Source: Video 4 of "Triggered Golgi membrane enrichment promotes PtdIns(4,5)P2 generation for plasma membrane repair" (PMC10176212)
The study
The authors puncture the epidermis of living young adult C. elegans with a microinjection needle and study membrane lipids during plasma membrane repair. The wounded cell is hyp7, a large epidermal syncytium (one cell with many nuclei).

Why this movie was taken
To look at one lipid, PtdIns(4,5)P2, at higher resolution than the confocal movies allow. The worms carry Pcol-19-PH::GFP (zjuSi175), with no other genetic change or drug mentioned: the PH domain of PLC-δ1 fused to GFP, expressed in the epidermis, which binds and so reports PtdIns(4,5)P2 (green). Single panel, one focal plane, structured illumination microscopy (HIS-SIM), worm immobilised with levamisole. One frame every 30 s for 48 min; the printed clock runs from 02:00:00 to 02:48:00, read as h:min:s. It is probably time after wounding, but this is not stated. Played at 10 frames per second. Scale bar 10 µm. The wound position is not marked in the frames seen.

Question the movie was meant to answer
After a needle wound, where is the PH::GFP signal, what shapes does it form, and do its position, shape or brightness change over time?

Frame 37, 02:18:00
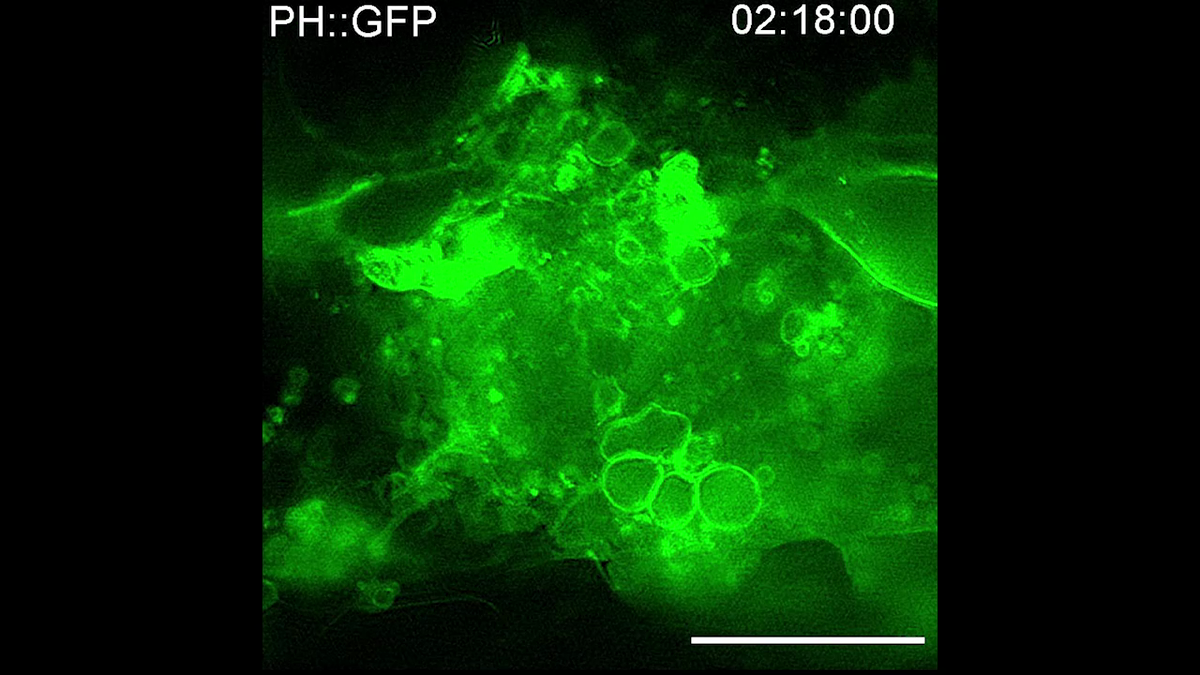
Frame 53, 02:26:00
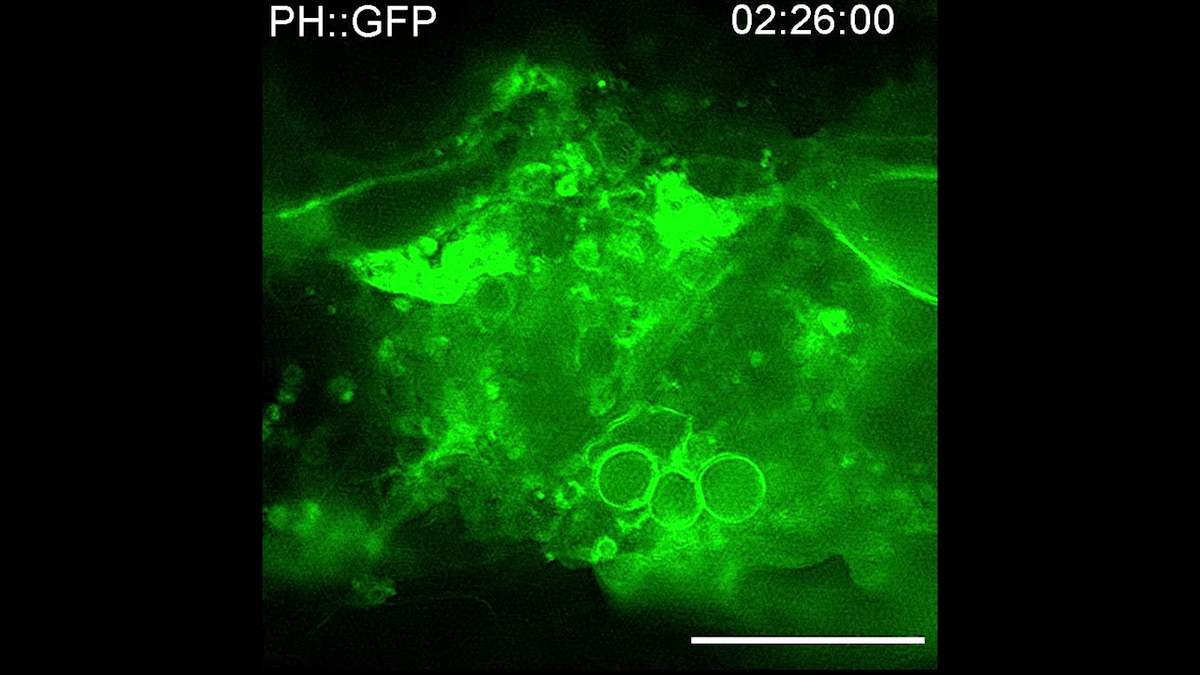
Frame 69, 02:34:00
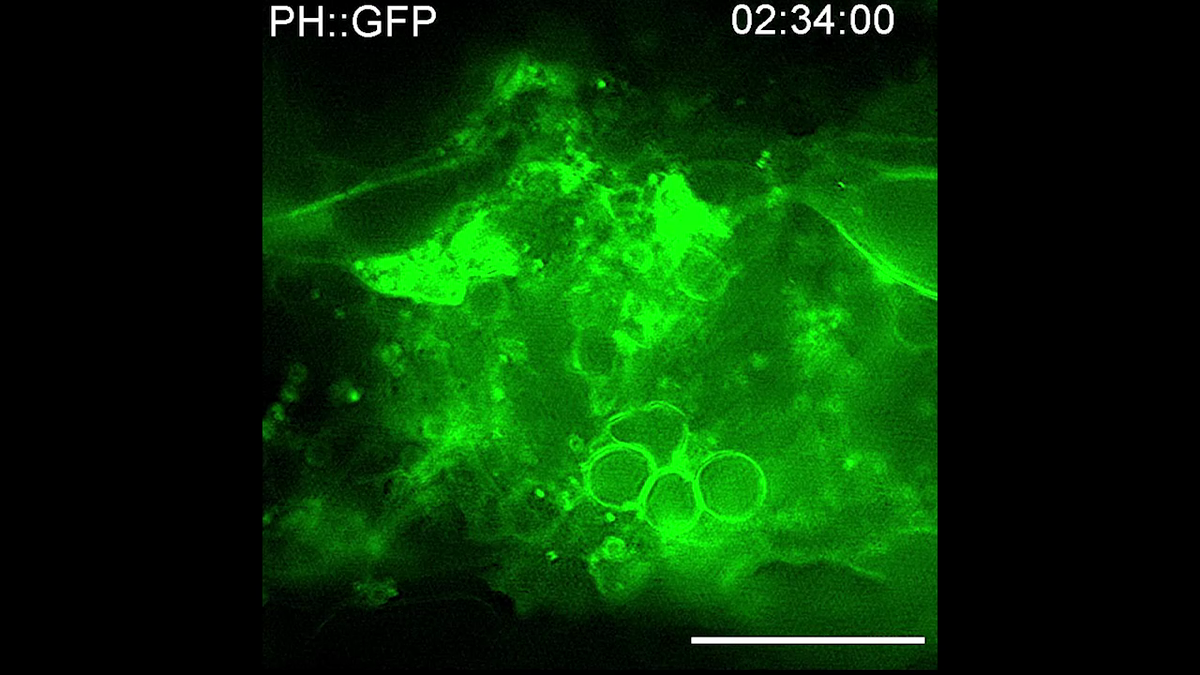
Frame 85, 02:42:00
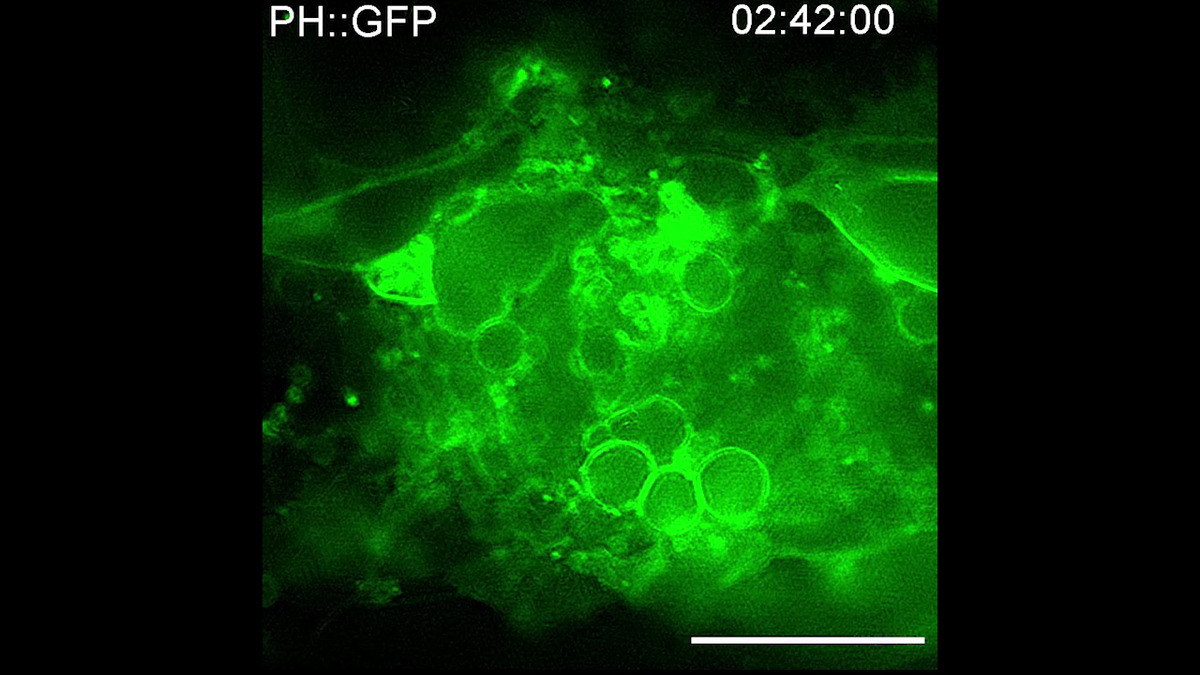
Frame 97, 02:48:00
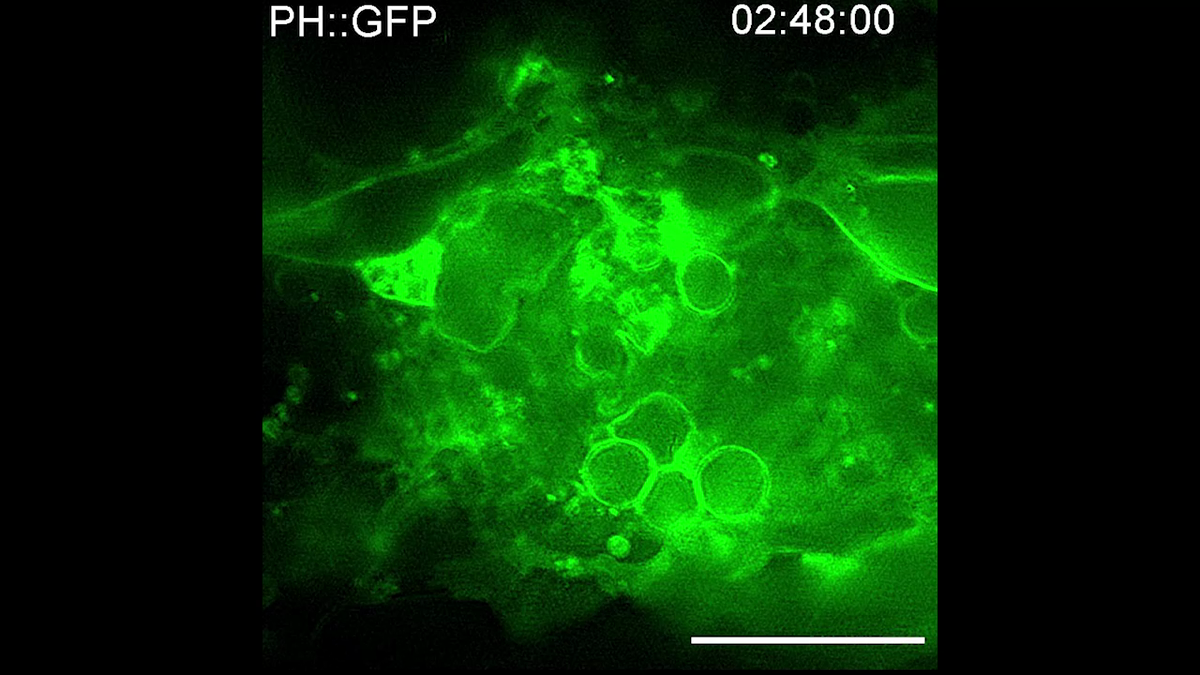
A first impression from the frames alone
A new PtdIns(4,5)P2-rich mass assembles while older masses loosen. Seen: where only faint membranes lay around 02:20, curved loops appear by 02:24:30, a bright patch by 02:27–02:32, and a compact rounded body about 2 µm or more across by 02:41–02:43:30. It then breaks into streaks and patches by 02:48. This runs opposite to bleaching and to the smallest mass, which loosens. Inference: masses may be turning over, built from curled tubules or rings and later dispersed, rather than being static debris of the wound. Local lipid synthesis or entry into the plane could give the same signal.

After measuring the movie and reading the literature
A late bright membrane clump at the wound
In one wounded worm, about two and a half hours after its skin cell was pierced, one small patch marked by a reporter for the lipid PtdIns(4,5)P2 brightened over roughly 15 minutes and was still there when the movie ended; one focal plane cannot tell whether it was built there or moved into view.

The deciding tests, a z-stack and a general membrane marker in the same animal, cannot be run on this single-plane movie. What follows concerns one mass in one worm.

When the worm's giant skin cell is pierced, it covers the hole with a tangle of membranes rich in the lipid PtdIns(4,5)P2. The first reader proposed that, more than two hours later, a dense mass of this material was assembled and then dispersed while older masses loosened.

The build-up is visible. Near the dark oval, curved loops at frames 46-50 give way to a wedge by 55-66 and a compact body of roughly 2-3 µm by 82-91. With each frame corrected for overall brightness, the bright area in that window rises from 1.7 to about 8 µm2 between frames 41-45 and 71-75. Drift is at most 1.5 pixels and bleaching would go the other way. The dispersal is not seen (0 of 1): the signal is at its plateau in frames 91-97.

Nor was the site empty before. It carried bright rings until frame 33, and these changed within one 30 s interval while most of the field stayed put. A cruder measure, area above twice background, was as high at frame 13 as at any later time. A link between the ring change and the later mass is inferred.

What it means is undecided. Membranes gathering in place is the simplest reading: bright patches grow locally in 4 of 4 other wounded movies and not in the one unwounded movie. In the movie with a membrane marker, late bright patches coincide with abundant membrane, so a special burst of lipid synthesis is not needed. But the blurred signal rose before the fine detail, as for an object entering focus, and the small older mass lost sharpness with brightness. The site is one of 21 local gains alongside 26 losses in the same period.

The paper already reports coalescing, enlarging structures and local increase for this movie, and Fig. S1B shows its frames to 160 min. Its FRAP finds reduced exchange at the wound, which does not favour fast turnover, though it concerns molecules, not whole masses. Other worm studies describe earlier PtdIns(4,5)P2 reorganisation or a persistent ESCRT-III assembly.

Verdict: a real local brightening, probably an ordinary instance of reported coalescence; turnover is untested and its dispersal step is not seen.

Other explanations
(1) A pre-existing mass or fold entering the focal plane, about 35%. For: blurred signal rises before fine contrast; older masses mostly lose brightness, and the small one loses sharpness too; ring sizes and the dark oval change; a large smooth body enters at left in frames 77-84; scattered tiles change at 89->90. Against: no field-wide refocus at 33->34, and loops are already resolved at frames 46-50. The order-of-signals test does not decide. (2) New local PtdIns(4,5)P2 synthesis on membrane already there, about 10%. For: the paper shows local production needing PI4K and PPK-1. Against: in V3 PH broadly follows the membrane marker; untested in this animal. (3) True turnover, masses assembled, dispersed and feeding new ones, about 4%. For: older masses fade while this one gains. Against: dispersal of the new mass 0 of 1; fading of the others also fits defocus; the paper's FRAP at 1 h shows a lower mobile fraction at the wound. (4) Gain, bleaching, lateral drift or splicing as sole cause: about 1%.

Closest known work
Nearest: PMC10176212 (source, passages and figures opened): same movie; coalescing, enlarging PH::GFP structures and local increase already reported. What is left as new is only the time course of one mass, and the abrupt local ring change before it. PMC7043892 (passages opened): PH-PLCδ1 domains vanish and reorganise within 15-30 s of a laser wound, then vesicles appear; same tissue and type of reporter, much earlier. PMC13762749 (passages opened): persistent ESCRT-III assembly at large wounds with slow turnover, supporting vesicle recruitment; a protein assembly, not a late lipid mass. PMC7855202 (review, passages opened): vesicles patch the wound via ESCRT, SYX-2 and EFF-1; no late PtdIns(4,5)P2 masses in the passages read. PMC11672324 (abstract only, not opened): late compensatory endocytosis near the wound, a possible route for turnover. Meng 2020, cited by the source, was not found by search and not read.

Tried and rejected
Lateral drift, bleaching and display gain as sole causes. Field-wide refocus or splice at 33->34: rejected, most of the change is in one region. Area above twice background: went against a new maximum, but unreliable because of the 5.4-frame oscillation and clipping. Focus-order test: inconclusive. PH/myr ratio in V3 as a stand-in for the missing marker: other animal, lower resolution, earlier time; no clear late PH excess in the wound. Dispersal of the new mass by 02:48: not supported. Not run, and not possible with these data: z-stack, same-animal membrane marker, PPK-1 or endocytic perturbation beyond two hours.

